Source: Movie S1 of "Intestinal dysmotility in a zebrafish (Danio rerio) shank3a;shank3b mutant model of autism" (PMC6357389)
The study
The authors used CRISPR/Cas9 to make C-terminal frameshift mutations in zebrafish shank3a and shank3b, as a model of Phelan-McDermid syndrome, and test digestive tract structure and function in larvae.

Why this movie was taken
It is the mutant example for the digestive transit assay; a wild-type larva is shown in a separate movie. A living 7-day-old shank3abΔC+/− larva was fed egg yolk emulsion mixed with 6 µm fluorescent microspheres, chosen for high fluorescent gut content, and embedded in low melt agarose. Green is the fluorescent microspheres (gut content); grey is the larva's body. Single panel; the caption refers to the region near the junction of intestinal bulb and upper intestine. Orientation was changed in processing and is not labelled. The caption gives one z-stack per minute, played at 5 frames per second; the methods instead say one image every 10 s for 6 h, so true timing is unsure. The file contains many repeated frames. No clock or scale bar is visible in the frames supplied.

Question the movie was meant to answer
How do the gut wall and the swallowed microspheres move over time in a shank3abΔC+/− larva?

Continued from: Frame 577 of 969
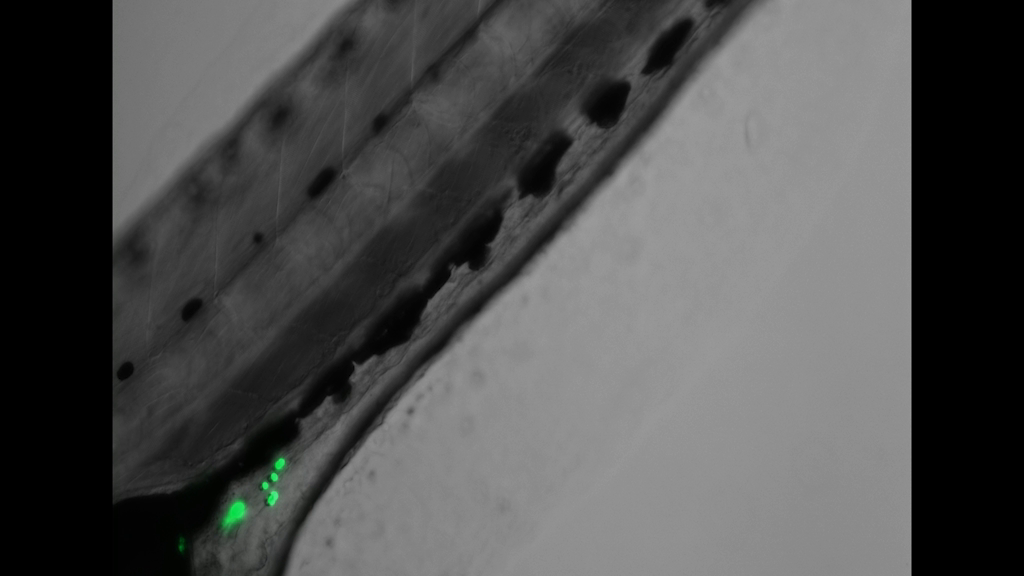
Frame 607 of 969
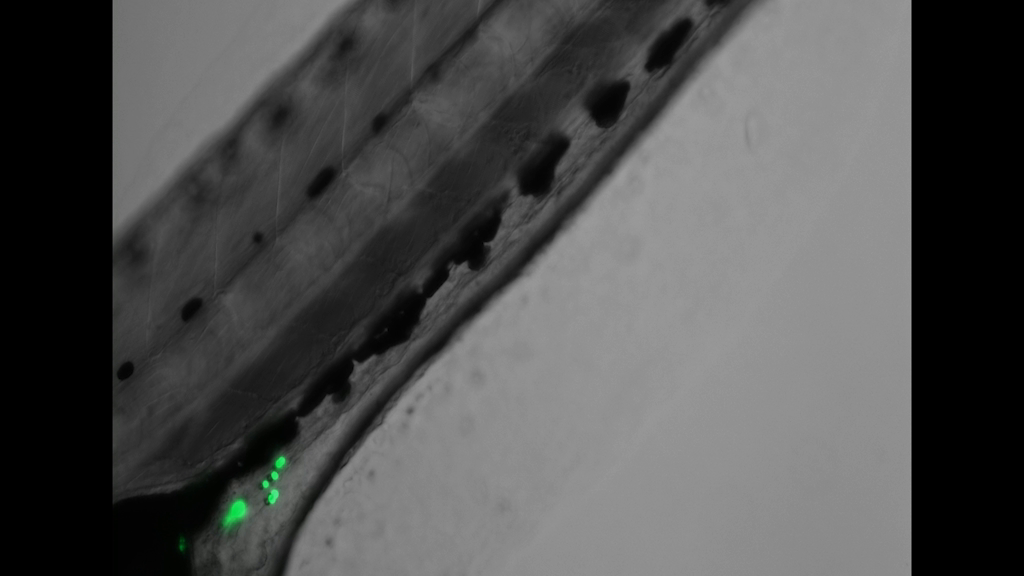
The gut still propels and mixes nothing. The clump and the separate beads edge tailward together by about a sixth of a bead's width, and the faint signal beside the pigment by less, all in order, too little to call transport. The slender intestine stays free of beads. Its folds sharpen and shift subtly, but no constriction travels along them, so weak wall tone or a focal change remain the possible explanations.

The ventral melanophores change more: late in the interval, small pale gaps reopen in their band and their edges become more scalloped. They reopen at the places where they faded before, while the beads lie farther tailward than when the gaps were last open. The gaps therefore do not follow the beads' position. A slight focal change could still reveal thin places in the pigment, but modest melanosome redistribution within the cells is also possible. Neither tells us how the gut's muscle or enteric nerves are working.

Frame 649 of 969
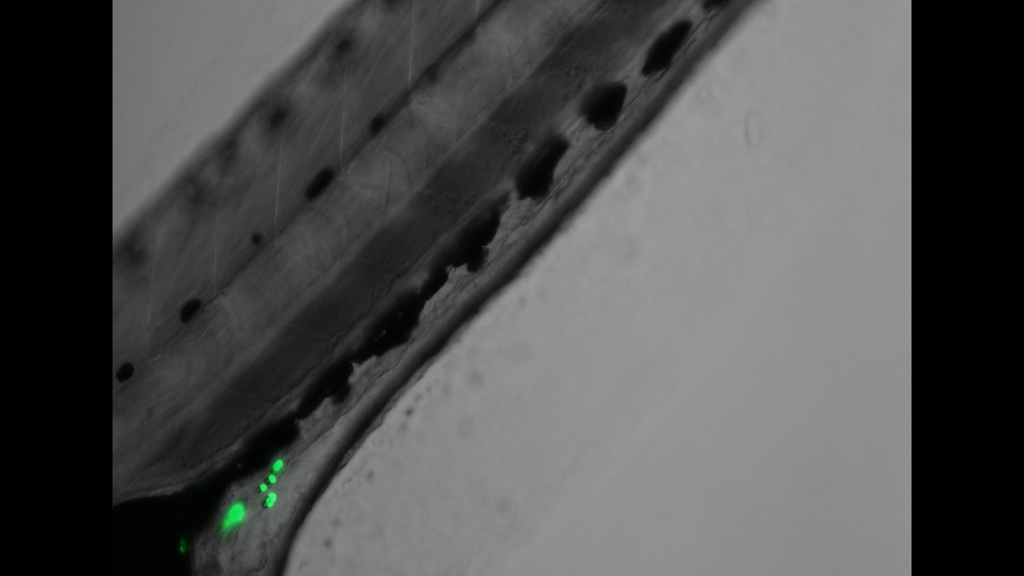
The gut still propels and mixes nothing. Late in the interval its contents edge headward and slightly toward the belly by less than half a bead's width, but the clump and separate beads keep their order and spacing. No bead enters the slender intestine, and no constriction crosses its folds.

The larva moves with them. The isolated ventral melanophores farther tailward, the continuous melanophore band, the trunk muscle and, less strongly, the flank melanophores all step headward, and so do the specks just outside the belly, which probably lie in or on the ventral fin fold. A mark farther out in the agarose stays put, so stage drift is unlikely, and a slight settling or roll of the larva within its mount is the likelier cause. A gut wave would not be expected to move flank pigment cells.

The band's pale gaps and scalloped edges persist as the tissue shifts, so they do not simply track this movement; slight melanosome redistribution remains possible. The beads still behave as though held by tissue or residue.

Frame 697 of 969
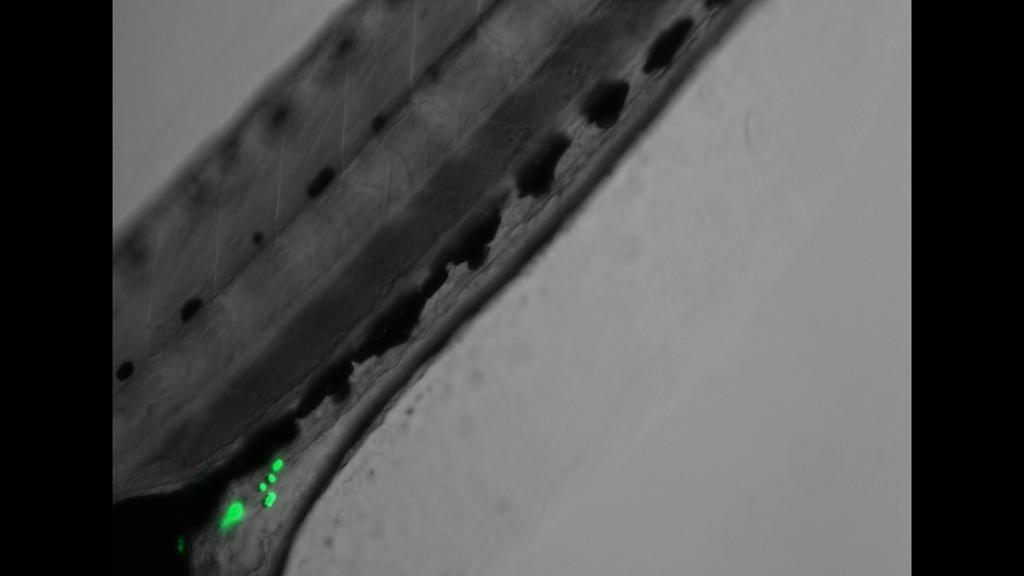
The gut remains still, neither propelling nor mixing its contents. The beads jitter along the gut but end where they began, while the clump and the faint signal beside the pigment ease toward the back by a fifth of a bead's width or so, and the separate beads by less. The slender intestine stays free of beads, with no constriction crossing its folds.

The clearer change is outside the gut. By the end of the interval, the isolated ventral melanophores farther tailward return tailward, largely undoing their last displacement, and the pale gaps in the continuous band become dim. Oblique trunk fibres also become a little clearer. This combination allows a slight roll of the larva or a focal change, and pigment spreading through the cells is not excluded.

The beads do not share the pigment's tailward return, so they need not follow every movement of the body wall. That mildly weakens attachment to the skin and fits contents held in the gut, but the shifts are too small to decide.

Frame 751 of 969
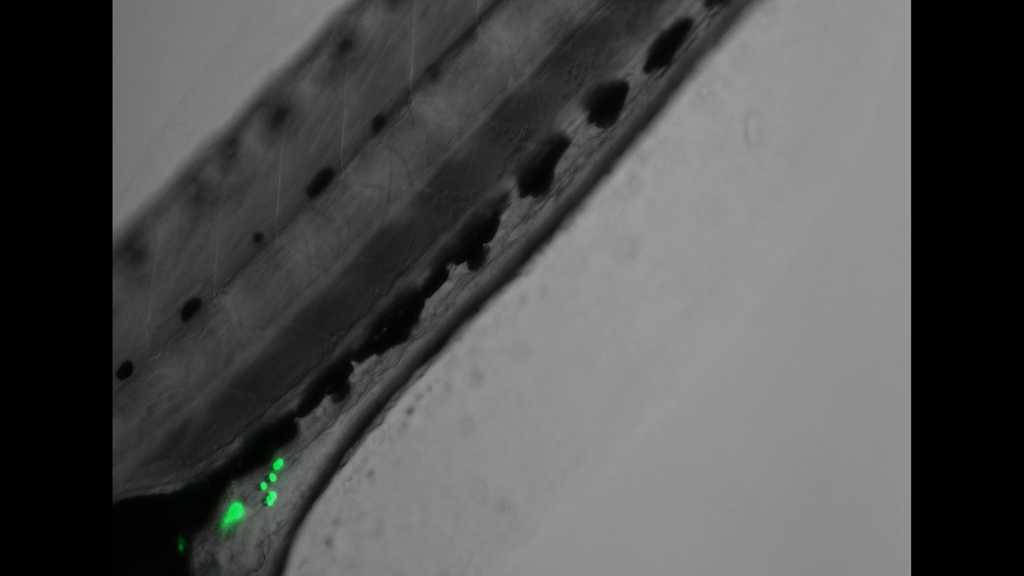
The gut still neither propels nor mixes its contents. The separate beads edge tailward and slightly toward the back by a barely resolvable amount, while the clump and the faint signal beside the pigment stay put. No bead enters the slender intestine, and no constriction crosses its folds. If real, this slight inequality would suggest that the separate beads and the clump are not held in one rigid mass, but a small offset between channels or a focal change could produce it too, and the beads keep their order.

The ventral melanophore band reopens small pale gaps late in the interval, while the isolated melanophores farther tailward hardly move. This weakens the roll of the larva I favoured last time for the gaps closing. A slight focal change, or melanosomes shifting within the cells, could open them without moving the body. Neither reports gut muscle or enteric nerve activity, so weak contraction and firmly held contents remain unresolved.

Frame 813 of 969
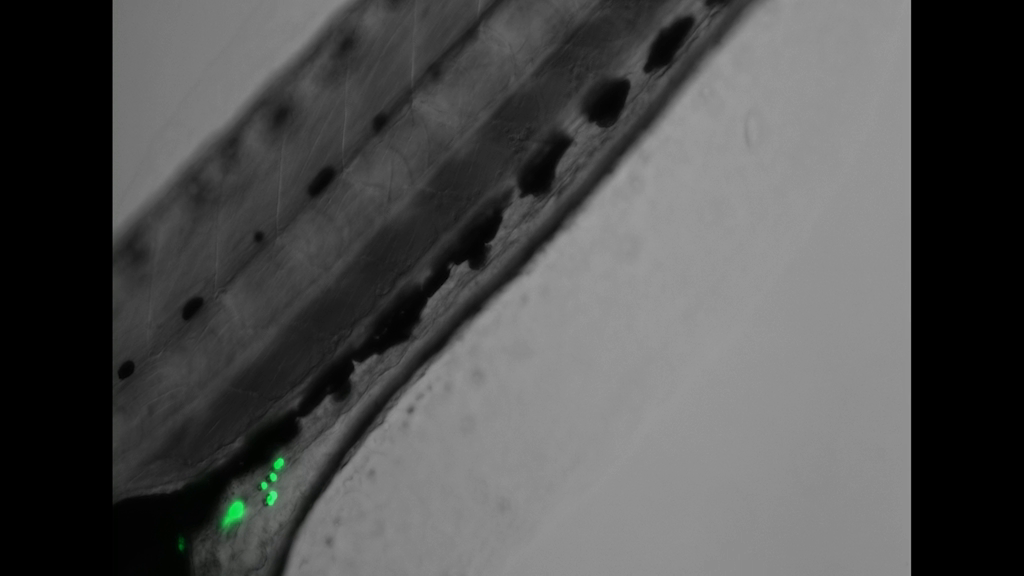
The gut still neither propels nor mixes its contents. The clump and separate beads keep their order and spacing, and the slender intestine remains free of beads. Its folds change subtly in sharpness beside the ventral melanophores, but no constriction travels along them, so a coordinated wave is not visible at the sampled moments.

The clump, the separate beads, the ventral melanophore band and the flank melanophores all edge tailward by about a tenth of a bead's width, which needs only a tiny settling of the larva. The clump moves at least as far as the separate beads, so the hint in my last note that it lags behind them gains no support here.

In the ventral melanophore band, the pale gap that brightened last time thins to a thread, while its headward neighbour stays open. One focal change would be expected to dim or sharpen such close neighbours together, so small movements of melanosomes within these cells become somewhat more plausible, though uneven depth could mimic them. The continued retention still cannot separate weak gut muscle from firmly held contents.

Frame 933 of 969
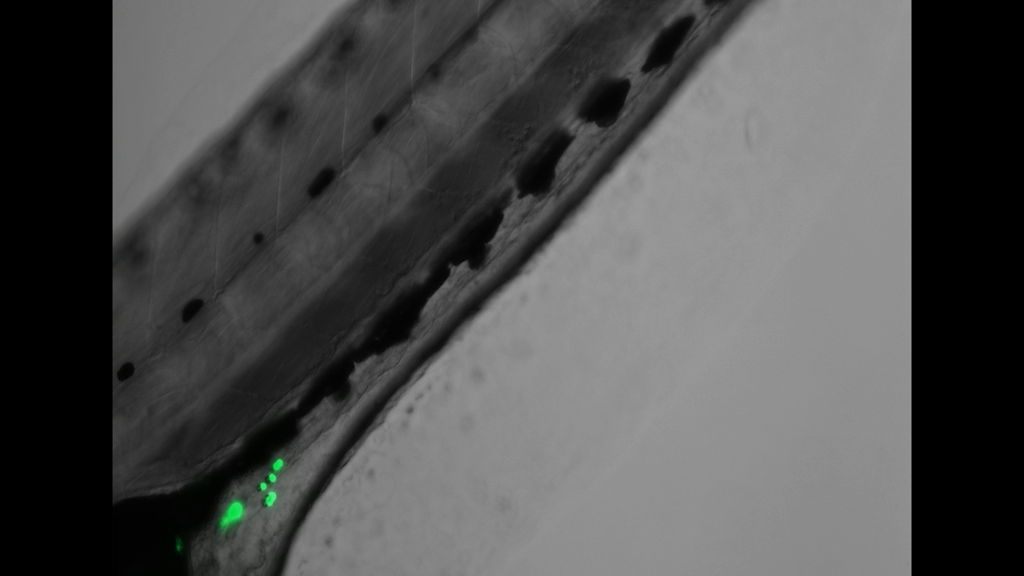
The gut still neither propels nor mixes its contents as the movie nears its end. The clump, the separate beads and the faint signal beside the pigment keep their order and nearly their spacing, no bead enters the slender intestine, and no constriction crosses its folded wall.

The beads first edge tailward and then ease back, ending headward of where they started by a fraction of a bead's width. The trunk, ventral pigment and the specks beside the belly also drift tailward and later part of the way back, and several flank melanophores edge toward the belly. A slow settling of the larva in its mount explains this better than flow in the lumen. Fine strands between the isolated melanophores and texture in the deeper trunk become a little clearer, so focus probably changed too, and the pale gaps in the pigment band nearly disappear.

Even this late, the beads broadly follow the tissue around them, which fits firm retention in residue or folds, though attachment to the skin is not excluded. The stasis is compatible with impaired motility, but cannot by itself implicate muscle, enteric neurons or enteroendocrine cells.

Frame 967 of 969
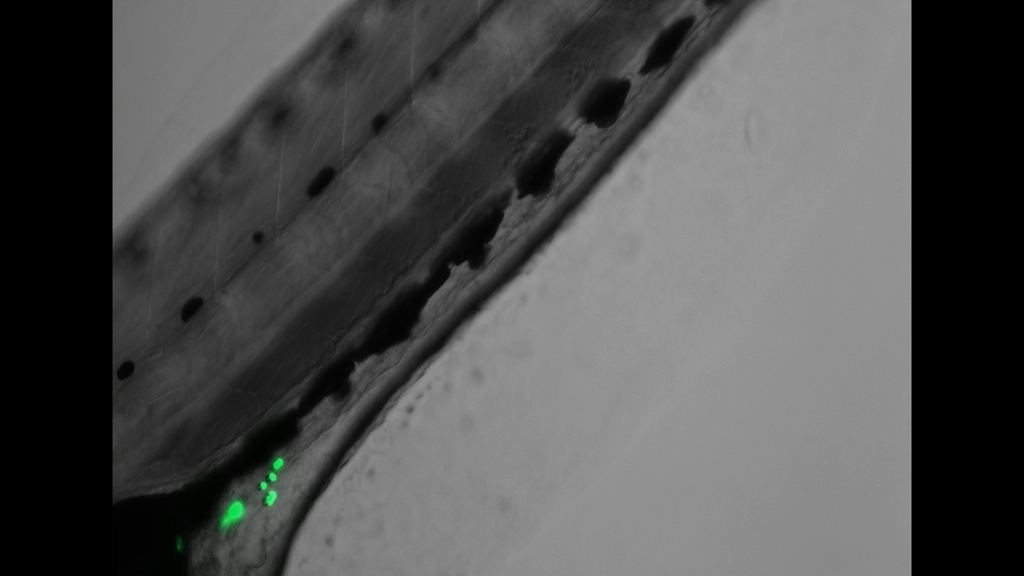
The gut ends the movie as it began, retaining its beads without visible propulsion or mixing. The clump, the separate beads and the faint signal beside the pigment keep their order and spacing, the slender intestine stays free of beads, and no constriction crosses its folds. The headmost flank melanophores edge back toward the back by a barely resolvable amount while the beads hardly move, and the trunk texture changes slightly, so a small focal change or settling is enough to explain this.

Across the sampled moments, each separate bead stayed within a little over half a bead's width along the gut, and the fold pattern beyond them hardly changed from one moment to the next. In the study's wild-type movie, with about as many sampled moments, the folds rearrange almost continually and beads travel down the intestine. Stillness of wall as well as contents makes a quiet gut more likely here than normal waves slipping past stuck beads. Impaired enteric or enteroendocrine signalling from truncated Shank3 is a plausible cause, but one larva per genotype, with uncertain timing, bead depth and state of health or anaesthesia, cannot establish it. That needs wall contraction measured across many larvae.

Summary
The larval gut is a stomachless tube whose smooth muscle, paced by interstitial cells of Cajal and tuned by enteric neurons and enteroendocrine cells, is known from other work to mix or propel food in waves; at 7 days they run both ways in the anterior intestine and tailward beyond it (PMC11611181). Times here are frame numbers, because real timing is unsure: the file holds about 200 distinct images, some 34 minutes at one per 10 s or 3.4 hours at one per minute. At frame 1 this larva held a bright clump, several separate beads and a faint signal beside the pigment, near the presumed bulb–intestine junction. Through frame 967 the beads kept their order and nearly their spacing, and no bead was seen in the finely folded intestine tailward. Their shared shifts stayed below a bead's width: slow easing toward the back by 323, a step headward and toward the belly at 425, tailward creep by 491 and its reversal by 529, a tailward step at 563, and headward easing by 649 and 933. The tissue often moved the same way, so slight settling of the larva, with focal change or channel offset, probably explains them. The large change at frame 7 and a smaller one at 425, reversed by 11 and 429, were probably focal.

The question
In this shank3abΔC+/− larva neither contents nor wall moved appreciably. The separate beads stayed within a little over half a bead's width along the gut, about 3 µm, and frames 1, 323, 529, 649 and 967 show the same arrangement. The intestinal folds kept almost the same pattern from each sampled moment to the next, and fold changes around 577–607 were no larger than focus could produce. The study's wild-type movie, with about as many images, shows what activity looks like: the folds rearrange almost continually and beads travel into the slender intestine, although they slow in its last quarter. Normal activity would therefore have shown here, even though single brief contractions could fall between images; other work gives one bulb contraction in roughly 30 s at 5 days (PMC11602112). The beads may still be stuck in residue or folds, or even lie on the skin, and pigment hides much of the presumed bulb. Stasis fits slow transit, but one larva of each genotype, with unknown health and depth of anaesthesia, cannot show that truncated Shank3 causes it.

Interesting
1. The beads moved almost only as a group, even the separate ones (frames 1–967), except that the clump and the faint signal slowly eased toward the back by up to a third of a bead's width. Mucus, food residue or epithelial folds may hold them, which would make bead arrest a poor measure of muscle strength. Confidence is high for cohesion, low for cause. Depth-resolved imaging with labelled mucus and epithelium would test this and exclude beads on the skin.

2. The ventral melanophore band opened and dimmed small pale gaps at fixed places (open at 529, dim by 563, reopened by 607, nearly gone by 933). They faded before the beads stepped at 563, neighbouring gaps changed separately by 813, and the focal slip at 425 did not open them. Melanosomes redistributing within the cells is plausible; confidence is low to moderate, since local focus could contribute. Fixed-light z-stacks, with adrenaline to aggregate melanosomes, would separate them.

3. The wall as well as the contents was still, unlike the wild-type gut, which suggests quiet muscle rather than waves slipping past stuck beads; confidence is moderate for this larva, low for cause. Mouse gut epithelium expresses SHANK3 (PMC6540607), so the epithelium is a candidate site beside neurons. Fast imaging of a smooth-muscle calcium reporter, in mutants and wild-type siblings with heartbeat checked, would show whether contractions are absent, weak or uncoordinated.

